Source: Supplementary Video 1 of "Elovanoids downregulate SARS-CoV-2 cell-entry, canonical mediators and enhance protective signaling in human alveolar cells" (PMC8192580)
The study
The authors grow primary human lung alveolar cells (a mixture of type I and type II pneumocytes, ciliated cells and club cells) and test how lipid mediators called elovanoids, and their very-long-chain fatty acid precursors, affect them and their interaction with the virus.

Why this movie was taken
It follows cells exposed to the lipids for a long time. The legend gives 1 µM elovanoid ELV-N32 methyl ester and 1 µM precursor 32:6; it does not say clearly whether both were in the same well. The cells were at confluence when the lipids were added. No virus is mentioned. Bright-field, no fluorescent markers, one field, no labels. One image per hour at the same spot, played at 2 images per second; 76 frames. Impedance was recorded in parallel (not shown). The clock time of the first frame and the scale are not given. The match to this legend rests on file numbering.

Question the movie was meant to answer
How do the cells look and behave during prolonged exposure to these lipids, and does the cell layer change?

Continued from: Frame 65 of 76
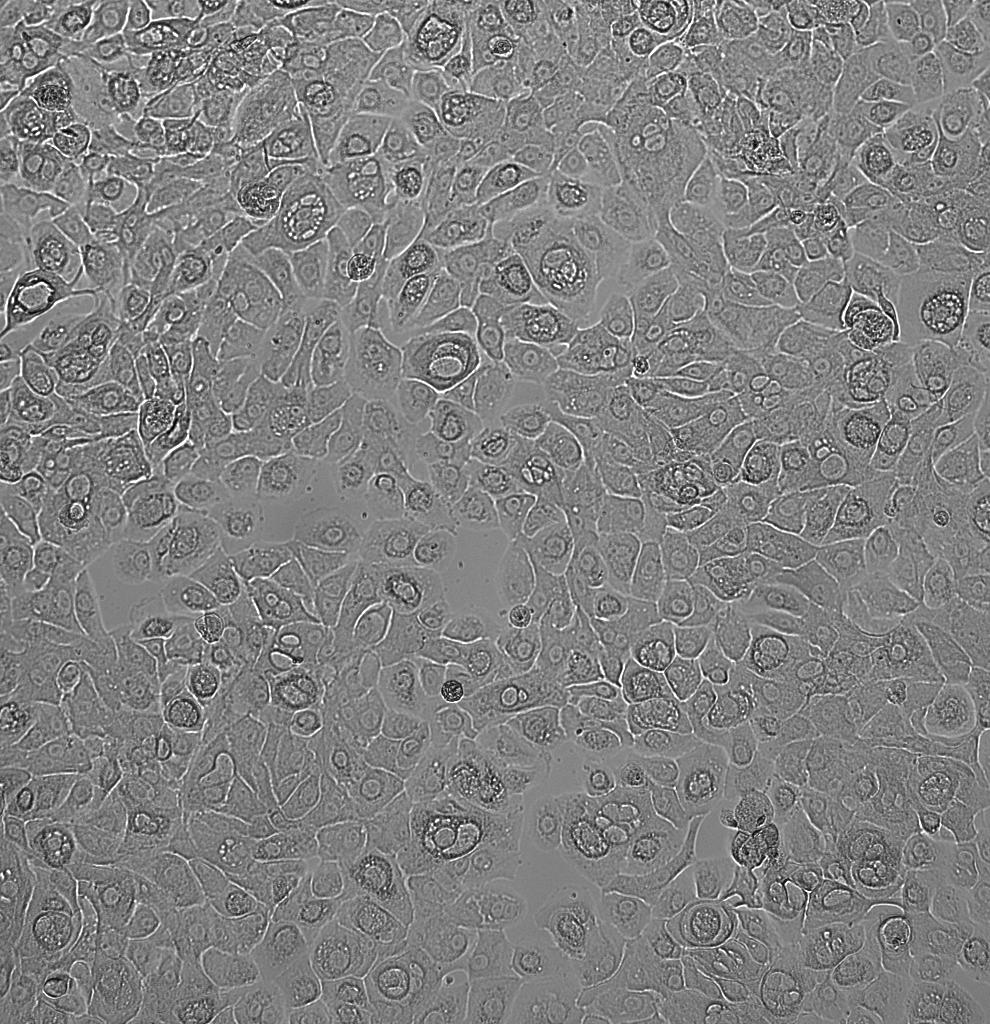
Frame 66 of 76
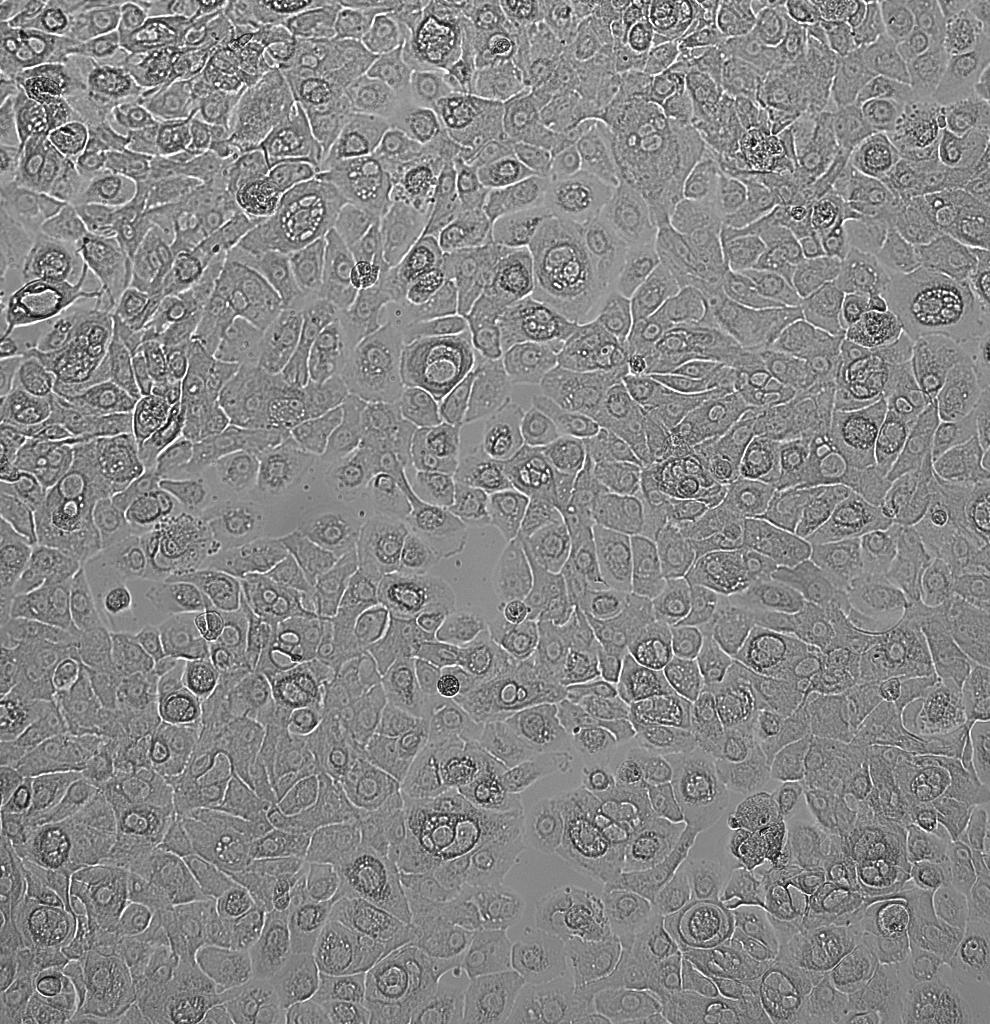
The epithelium's surface activity is cycling within an hour: some cells become granular as others smooth, while spreading continues at the openings. The broad upper-right cell is granular again, so its smoothing was only a pause, and a flat cell above the left-central opening has developed a wide beaded fringe. A compact cell above centre now sheds or extrudes small beads on one side. Reversible blebbing or ruffling still fits most of these changes, but fates are open. The bright-edged cell lower on the right has turned granular rather than dividing, weakening my suggestion of mitosis.

Inside the left-central opening, a small round body appears where flatter cells had been, probably one that retracted to divide or detach. Farther right, a cell extends a thin margin into that space, and another sends a process into the lower-central opening.

On the right, the crescent opens and leaves the granular cell behind, favouring transient wrapping over completed engulfment. At left, the patch gains a thin upward strand, again redirecting tension.

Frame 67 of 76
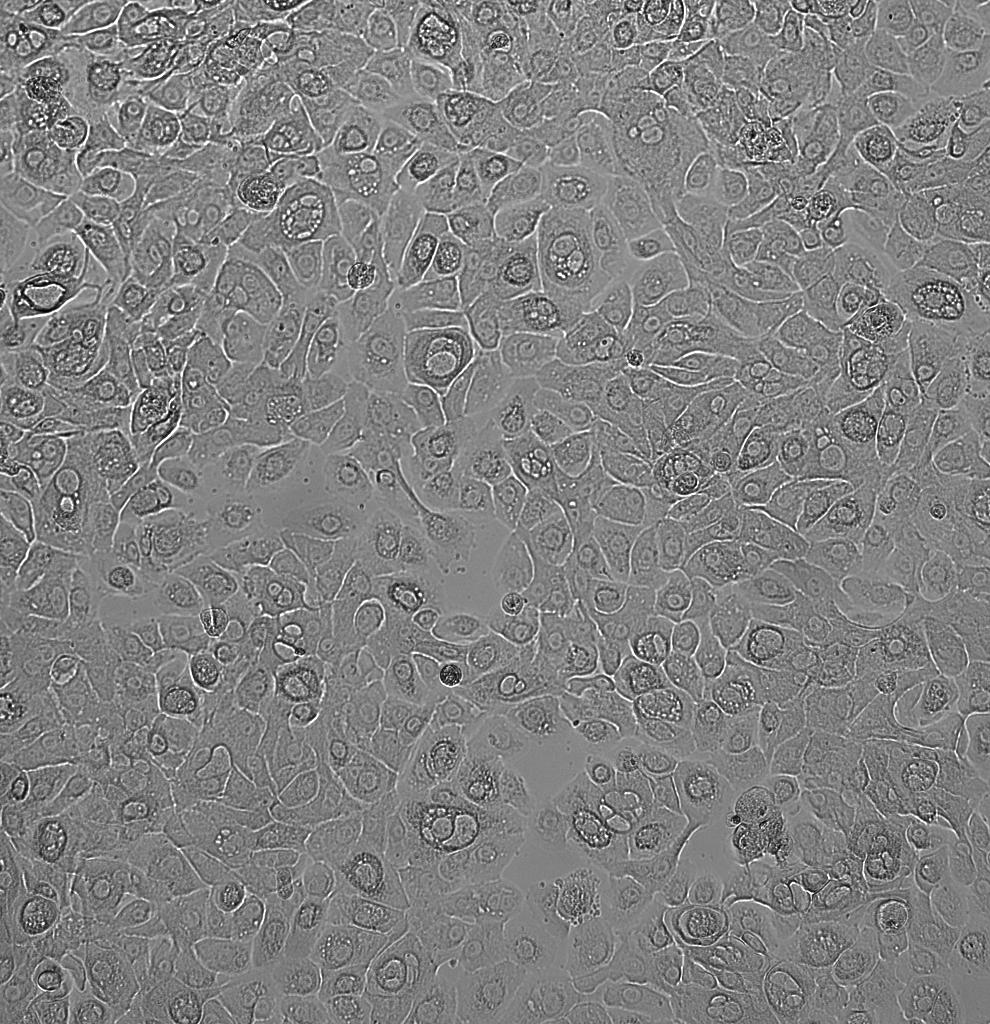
Several cells above centre and left of centre are completing another contraction-and-recovery cycle, while other cells begin one. The compact cell that was producing beads is now a smooth-edged oval, so shedding or extrusion looks less likely than reversible blebbing. The flat cell above the left-central opening has also lost most of its fringe. The small round body inside that opening is slightly broader but hasn't divided or clearly respread, leaving its fate open. In contrast, a cell below the lower-central opening becomes densely beaded within the hour.

Coverage is still shifting. The process that reached into the lower-central opening has withdrawn and its smooth space is wider, probably because protrusion failed to find a stable attachment. At right, a new sharp-edged opening appears beside the large vesicle-rich cell. Lower down, the granular cell I first thought might divide narrows, leaving a crescent of clear space against its neighbour, consistent with local contraction. The left patch keeps its strands, with a broader pale protrusion beside it. The compact cell below centre remains unspread.

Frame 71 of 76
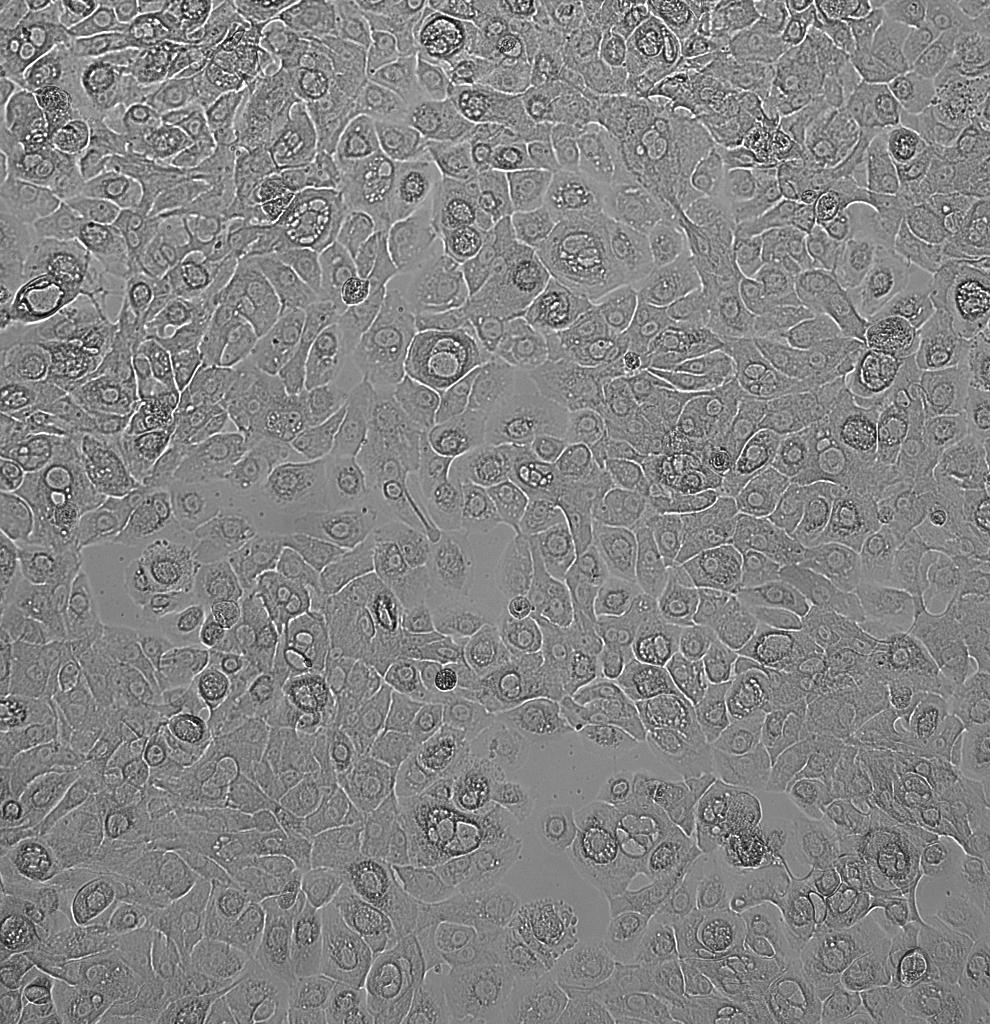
The epithelium is again losing coverage overall, by a third or more in four hours, while single cells switch their surface activity on and off. At the left end of the left-central opening, one cell is beaded after an hour, smooth the next, then fringed again by the last hour. The cell below the lower-central opening also seems to lose its beads midway, then regains them and spreads wider. In gonadotrope cells, two or three blebs turn over each minute while the episode lasts at least 90 minutes (PMC5454083), so each granular frame here probably samples a longer bout of cortical contractility rather than progressive death.

Clear space spreads around the left cell within two hours and remains, and the lower-central opening widens. Meanwhile, flat cells occupy the opening beside the large vesicle-rich cell on the right, and the crescent lower down closes, but a sharp-edged opening appears at lower right. The dense cluster there now abuts the island to its left, with its arched strand gone, suggesting that pulling brought them together; a thin thread still ties it to cells on its right. The compact cell below centre remains unspread.

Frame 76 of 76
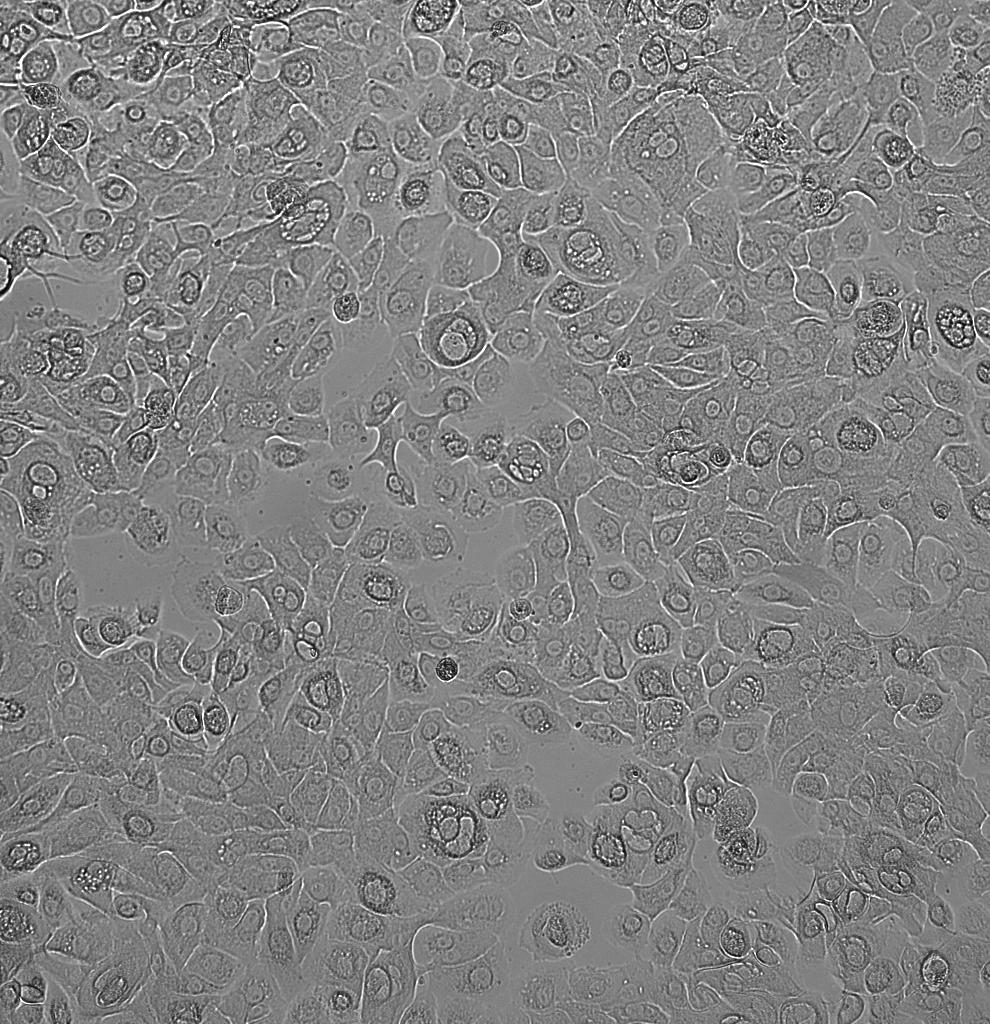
The epithelium ends the recording still linked and moving, but with more clear space than at any earlier time, on both the left and the right and mostly in the lower half. At the far left, the vacuole-bearing cluster retreats, leaving thin radiating strands across a widening opening, probably retraction fibres still anchored to the dish. The dark-rimmed clear patch moves away with the cluster as a unit, which favours a vacuole or enclosed lumen over the simple gap I also allowed. A channel beside the large vacuolated cell opens within about two hours and persists. Below it, the tailed cell loses its tail by the third hour, and a narrow-waisted, branched cell then bridges the space.

Repair is only partial elsewhere: cells cover the sharp-edged lower-right opening, but a new gap spreads between the dense cluster and the cells it had been tied to. The compact cell below centre never respreads.

Over 75 hours, the layer remodels without general collapse. It was almost fully covered only from about 5 to 21 hours and then opened in waves. Without an untreated control, neither survival nor these gaps can be credited to the lipids.

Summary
The sheet stays together through adhesion, spreading and contraction: cells crawl into free space and pull on neighbours, and junctions decide whether the pull closes an opening or makes another. Probably actin-driven protrusion, actomyosin and cadherin contacts do this work, but none is labelled.

At 0 h the cells form an uneven layer with inward-curving gaps and about ten beaded cells. Existing cells flatten and close the upper gaps within 1 to 2 h and the lower ones by about 5 h, too fast for proliferation. From about 5 to 21 h the sheet is fluid but almost fully covered. From about 24 h, openings form, fill and reappear nearby. Clear area peaks near 57 h, dips near 65 h, and is largest at 75 h, about 1.5 to 2 times its starting extent (roughly 5 to 11% of the field, depending on the cut-off). It lies on both left and right, mostly in the lower half.

Surface beading often reverses within hours. No death is certain, and damage doesn't visibly spread.

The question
The movie answers partly. During 75 hours of exposure, most cells stay attached, spread and motile, with borders and nuclei visible (frames 1, 25, 36, 65, 76), so there is no general toxicity or collapse. The legend reports unchanged impedance over five days, which fits, though those data aren't shown. The layer does change: early closure (frames 1 to 6), then shifting openings that grow overall (frames 24 to 76). Some smooth areas may hold very thin lamellae, so coverage is uncertain. In the study's infected-cell movie, for which no lipid is listed, cells also flatten early and openings form and refill, so neither behaviour needs the lipids. That isn't a control: the movie can't show whether the lipids protected, harmed or did nothing, the lipid combination is unclear, and cell types, viability and barrier function are unmarked.

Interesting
Reversible beading: one upper-right cell, followable hour by hour, is smooth at frame 44, beaded at 45 to 49, smooth at 50 to 53, beaded at 54 and 55, then smooth and beaded again by 61. This fits cortical contractility rather than apoptosis; other stressed cells can also recover from profound blebbing (PMC10329692). I am confident it reverses, less so of the mechanism. Test with minute-scale imaging of membrane and caspase reporters, with and without myosin inhibition.

An unshed compact cell: one below centre is already compact in the first hours and stays so to 75 h, carried about four of its own diameters by its neighbours. It could be a dead cell awaiting clearance or a quiescent one held by the sheet. Persistence is clear; viability is unknown. Test with viability dyes and confocal sections.

Long-lived vacuolated cells: large vesicle-rich cells are present at the start, so the lipids need not have caused them, and some persist to the end. They could be type II cells, lipid-loaded or senescent. I am unsure. Test with surfactant protein C, neutral-lipid and senescence staining, labelled 32:6 and a vehicle control.

